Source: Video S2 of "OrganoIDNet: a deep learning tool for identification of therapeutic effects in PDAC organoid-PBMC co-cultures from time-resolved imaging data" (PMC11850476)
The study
The authors grow organoids from human and mouse pancreatic ductal adenocarcinoma (PDAC) in Matrigel, image them live without dyes, and use a deep-learning program, OrganoIDNet, to outline organoids and measure their count, area, shape and brightness, with or without drugs or blood immune cells.

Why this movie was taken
It shows how the program handles human patient-derived organoids in successive images of one field. Single panel: greyscale bright-field (phase-contrast) images from an Incucyte live-cell system, with a green overlay. Green is not fluorescence; it is the mask drawn by the program on what it recognises as an organoid. Elsewhere in the study, green masks mean organoids classed as healthy and red as unhealthy, based on mean pixel intensity. The treatment, if any, is not stated for this movie. The study generally imaged every 4 h for up to 100 h; the interval between these 13 frames is not stated and no clock is printed. Scale bar 200 µm.

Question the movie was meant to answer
How do the organoids, and the number and area of their masks, behave over time?

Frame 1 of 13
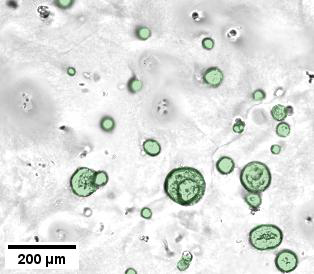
These are human pancreatic ductal adenocarcinoma organoids: clonal or small-cluster growths of tumour epithelial cells held in Matrigel, whose laminin and collagen IV engage integrins and supply a basement-membrane-like cue. In such cultures the cells typically polarise, with their basal side toward the gel and apical side toward a central lumen. They enlarge as cells divide in the wall and as ion-driven fluid secretion inflates the cavity. The series asks whether these structures grow, persist or collapse, and whether the program's masks follow them; any treatment is unstated.

At the start, the population looks largely intact but very uneven in size. About two dozen masked bodies range from roughly 25 to 120 µm across, probably reflecting different founding sizes, starting times or growth rates. Many have smooth, round outlines with a dark rim and clear centre, which fits a closed epithelial wall around fluid, although brightfield refraction at the edge also darkens the rim. Several larger organoids hold granular dark material, probably dead cells shed into the lumen. The largest contains a second ring, either an inner compartment or another organoid at a different depth. Small, dark, irregular unmasked bodies are probably dead cells or fragments, while the broad blurred shapes are probably organoids out of focus, so mask count underestimates the culture.

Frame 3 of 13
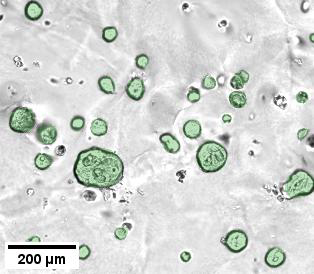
The organoids persist, but neither they nor their layers hold fixed places. Most of the field, including a cluster of small organoids, debris and a lower-right organoid, shifts together by about 150-170 µm, which bulk gel movement or stage repositioning could cause. Two dark bodies elsewhere move only about 60 µm, so different depths probably slide past each other.

Two organoids travel well beyond this shared shift. The oval one at lower right goes the opposite way, some 260 µm relative to its neighbour, and reaches the field edge. The largest, if correctly followed, moves about 110 µm further than its surroundings, away from its large round neighbour. Uniform gel carriage cannot explain either; loose gel or active movement could.

Growth is modest and uneven. Several recognisable small organoids barely change, whereas the largest widens from about 120 µm to 145 by 123 µm and now shows several inner compartments. Fusion, wall infolding or overlapping organoids could each explain this. The round neighbour keeps its 90 µm diameter as its interior becomes folded and granular. A smaller organoid that touched it is now separate and bean-shaped.

Masks rise from about 24 to 30, mainly as bodies enter the field or focus, so this does not show new organoid formation.

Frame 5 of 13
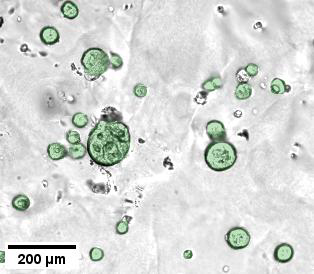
The organoids on the left rearrange more than they grow, while those at the lower right barely move. An 80-90 µm lobed organoid, if correctly followed, travels some 250 µm relative to them, so uniform gel carriage fails here. The Matrigel may be locally soft, or the organoids may move actively: about one in ten chick intestinal organoids crawls through Matrigel (PMC6514079), although early PDAC organoids stayed static in it elsewhere (PMC12294231).

The largest organoid rounds up, from about 145 by 120 µm to 125 by 130 µm, without clear gain in projected area, so its earlier widening was probably change in shape or orientation rather than growth. It still shows several inner compartments. A dark, blurred, unmasked mass now abuts it, probably the out-of-focus organoid masked there one frame earlier, so a lost mask need not mean death. The 90 µm round organoid is close to its earlier size, with a small neighbour drawn against it but no visible fusion.

In the small cluster, two masked organoids become speckled, unmasked bodies beside intact neighbours, possibly dying. Masks fall from about 30 to 24, but organoids leaving the field or overlapping also contribute, so this is not a death count.

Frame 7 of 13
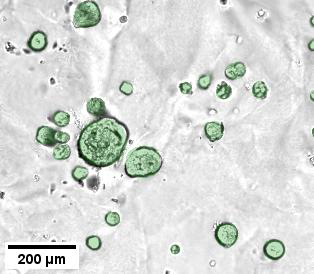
The largest organoid now grows in earnest: its masked diameter rises steadily from about 130 to 143 µm, roughly a fifth in projected area, and it stays round, which a turn or shape change explains poorly. Its separate compartments give way to one granular core inside a clearer rim. Small lumens swell and fuse in mouse PDAC organoids, and cell death also opens dark cavities (PMC11269295); either may be acting here, but a shifted focal plane could contribute.

The roughly 90 µm organoid travels some 190 µm beyond the small shared drift to lie beside it, faster in the second step. It elongates to about 110 µm on the way and now measures about 100-105 µm, while its former small neighbour stays close to its place. Bulk gel carriage cannot explain this. Active migration, matrix traction between organoids, or sliding through a loose or liquid pocket all remain possible. The two lie close, with no visible fusion.

The case for local death weakens: both speckled cluster organoids regain rounded, masked outlines, and the dark mass on the largest resolves as a round, masked organoid. Other cluster members now look speckled, so focus or surface debris may be involved.

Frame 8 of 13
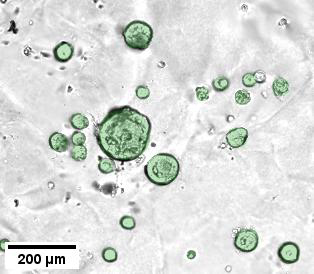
The largest organoid takes over the site of its small upper neighbour, either beginning to fuse with it or sliding across it at another depth. Once a shared displacement of about 50 µm, seen in debris and organoids alike, is discounted, the large body has moved some 40 µm toward that neighbour. The neighbour is no longer separate, and a dark, angular shoulder marks where it sat. One mask now covers both, so the gain to roughly 150 by 160 µm cannot be read as growth. True fusion would require the two epithelial walls to join and their lumens to connect, which is not visible.

The 90 µm companion stays in place and rounds up, so the pair separates, weakening any steady mutual pull. A small organoid below moves with the large one, suggesting adhesion or a shared pocket of soft gel.

Far to the side, one member of a doublet turns pale and speckled and loses its mask, possibly dying, though similar changes reversed earlier. Masks fall from about 26 to 22, mostly through exits at the edge.

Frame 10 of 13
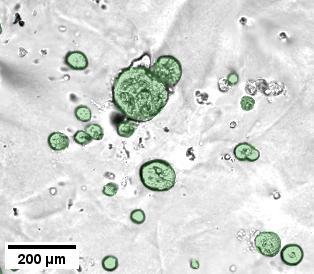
The largest organoid and an 85 µm organoid above it move toward each other and come into contact. Their centres go from about 300 to 170 to 95 µm apart while debris shifts only 20-40 µm, so this is local motion, not stage drift. The small organoid below keeps pace with the large one, suggesting adhesion or shared soft gel; the lower companion stays behind. The pair overlap with both contours readable, so fusion is not shown. A clear angular pocket lies beside the contact, about where a small organoid riding on the 85 µm one should be; it may be that body deformed, or fluid.

The large body, about 155-160 µm, has lost its shoulder. A dark patch crosses it midway, and a dark, out-of-focus body now appears at its opposite margin, so the neighbour it seemed to absorb more probably slid across at another depth.

At lower right, a long-stationary organoid slides about 50 µm against its still neighbour, leaving granular debris behind, which bulk gel flow explains poorly.

In the upper-right cluster, several organoids lose smooth rims and become granular clumps, probably as their epithelium breaks up, though similar changes reversed earlier. These losses, rather than edge exits, largely explain masks falling from 22 to about 19.

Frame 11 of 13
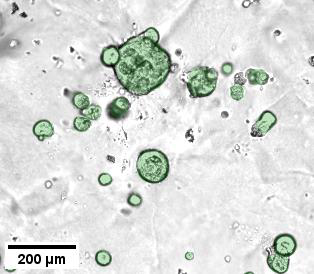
The largest organoid gains new neighbours and loses old ones, so contact here looks reversible rather than committed fusion. An oval organoid of about 55 µm, previously some 105 µm from its edge, travels about 110 µm beyond the debris and now presses against its wall. A 40 µm masked bulge sits where the clear pocket was, perhaps the small organoid that rode on the 85 µm partner. The wall between oval and bulge runs straight, as if under tension.

The 85 µm partner has probably slid on past. A similar-sized, lumpier organoid now lies about 175 µm away centre to centre, in the direction and at about the pace the partner was already moving. The large body measures about 163 µm, almost unchanged, which gives no support to absorption. The small organoid below still keeps pace, with a slightly wider gap, so shared gel or loose adhesion remains possible.

At lower right, the organoid that left its debris behind travels about 100 µm further, past and partly beneath its still neighbour. In the upper-right cluster one clump stays granular, while another is masked again. This recovery and contact at the field edge help raise masks from about 19 to 22, without showing new organoids.

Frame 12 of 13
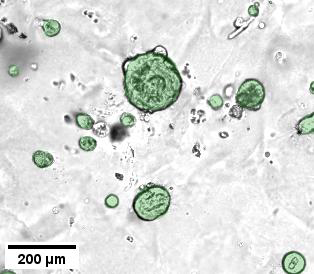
The largest organoid keeps the small body on its upper wall but no longer has a separate oval neighbour. The large and small bodies shift with nearby debris, so their attachment holds, although the small one is now a clear, unmasked bulge of about 35 µm. Where the oval pressed, only a thin clear crescent remains, its rim continuous with the large outline, and a ring about 55 µm across shows inside the large body, roughly where the oval would be had it kept its course and pace. Merging or overlap therefore fits best; to be the similar organoid far to the left it would have had to travel some 240 µm in one step. The large body widens from about 163 to 171 µm, an area gain close to the oval's, but growth could supply that too.

The former 85 µm partner slides another 120 µm or so away, onto the granular cluster. The lower organoid, now about 105 µm, travels about 55 µm beyond the debris, becomes oval, and its core reorganises into slit-like folds, perhaps a partly collapsed lumen. Its small neighbour vanishes where it now lies, so overlap or merging is possible.

In the left-hand trio, one organoid fragments and loses its mask, probably dying. Masks fall from about 22 to 16, mostly through overlap and lost recognition, since entries roughly offset exits.

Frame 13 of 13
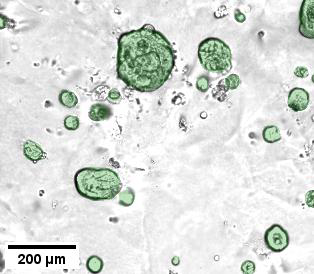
The organoids keep sliding past one another in loose gel, and the lower one now moves furthest: about 100 µm beyond the roughly 75 µm shift shared by nearby debris, stretching from about 105 to 140 µm long. A pale small organoid appears on its trailing side, about where it had been lying. This favours overlap over merging for the neighbour that vanished last time. Another small organoid disappears at its leading end, so overlap, or fusion contributing to the elongation, remains open.

The largest organoid stays about 170-185 µm across, with its small bulge attached and its inner contour still present, now more angular. An organoid to its right, probably the former partner, leaves its granular companion and approaches to about 200 µm centre to centre. It widens from about 85 to 100 µm, too quickly to attribute to growth alone; flattening or a changed focal plane could contribute.

Masks rise from 16 to about 23, mostly through entries as the field shifts, plus a dark blurred body now recognised. The count reports visibility more than proliferation.

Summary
Human PDAC organoids are tumour epithelial growths held by Matrigel. In such cultures they generally enlarge through cell division and lumen fluid secretion. The population began largely intact and uneven (frame 1, about 25-120 µm). Rearrangement started at once: by frame 3 an oval organoid had moved some 260 µm against its surroundings, and in frames 3-5 left-hand organoids changed neighbours while the lower-right ones barely moved. The largest organoid grew from about 128 µm (frame 5) to 142 µm (frame 7) and 179 µm (frame 13). Its neighbours mostly slid past: one crossed it at another depth (frames 7-10), and an 85 µm partner touched it, then probably moved on (frames 10-12). A small oval that pressed on it and vanished (frames 11-12) is the best candidate for merging, but no wall or lumen was clearly seen joining. The lower organoid travelled far by frame 7 and again by frames 12-13. Some small organoids turned granular or broke up (frames 8-12), probably dying, though several granular appearances reversed. Overall, the culture persisted, with growth, local loss and much rearrangement. The frame interval is unstated, so rates are unknown.

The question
The authors' caption presents this movie as organoids merging, which increases area and decreases counts. The movie supports that only partly. Mask number shows no sustained trend: about 24 in frame 1, 30 in frame 3, 22 in frame 8, 16 in frame 12 and 23 in frame 13. Field-edge crossing, overlap, focus and changing recognition explain much of this, so count measures neither births nor deaths. Total masked area fluctuates, from about 59,000 µm² (frame 1) to 77,000 (frame 3), 61,000 (frame 12) and 84,000 (frame 13), again affected by what enters the field. Individual areas are clearer: the largest nearly doubles in projection from frame 5 to 13, the lower organoid gains roughly 40% between frames 5 and 12 (about 88 to 105 µm), and a stationary lower-right organoid gains about 40% between frames 1 and 9. The last gain, without contact, shows growth alone can raise area. Treatment is unstated and this field has no paired control, so drug response cannot be judged.

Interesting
Organoids slide independently. One moved some 190 µm beyond the shared drift by frame 7 and about 100 µm more by frame 13; another left its debris behind and passed a still neighbour (frames 9-11). Independent motion is fairly certain; its cause is not. The study's movie of untreated human organoids in a Matrigel sandwich shows similar rearrangement, so it need not mean treatment; another of its movies stays nearly still. Chick intestinal organoids can migrate at 10-20 µm/h and fuse on collision (PMC6514079), whereas early PDAC organoids were static in Matrigel (PMC12294231). Embedded beads, with protease or myosin inhibitors, would separate gel flow from migration.

Growth is unequal. A small organoid near the lower edge stays about 25-30 µm across frames 5-13 while mid-sized and large ones expand. It may be quiescent, short of founder cells or lacking an expanding lumen. The size difference is clear, its meaning uncertain. Tracking with EdU and a cell-cycle reporter, plus blocking fluid secretion, would test this.

The largest organoid's interior reorganises, from several compartments (frame 5) to a granular core (frame 7), then a ring (frames 12-13). Lumen coalescence, shed cells or an engulfed or overlapping neighbour are possible; confidence is low because depths overlap. Mixing differently labelled organoids and imaging actin and lumens confocally would distinguish fusion from overlap.

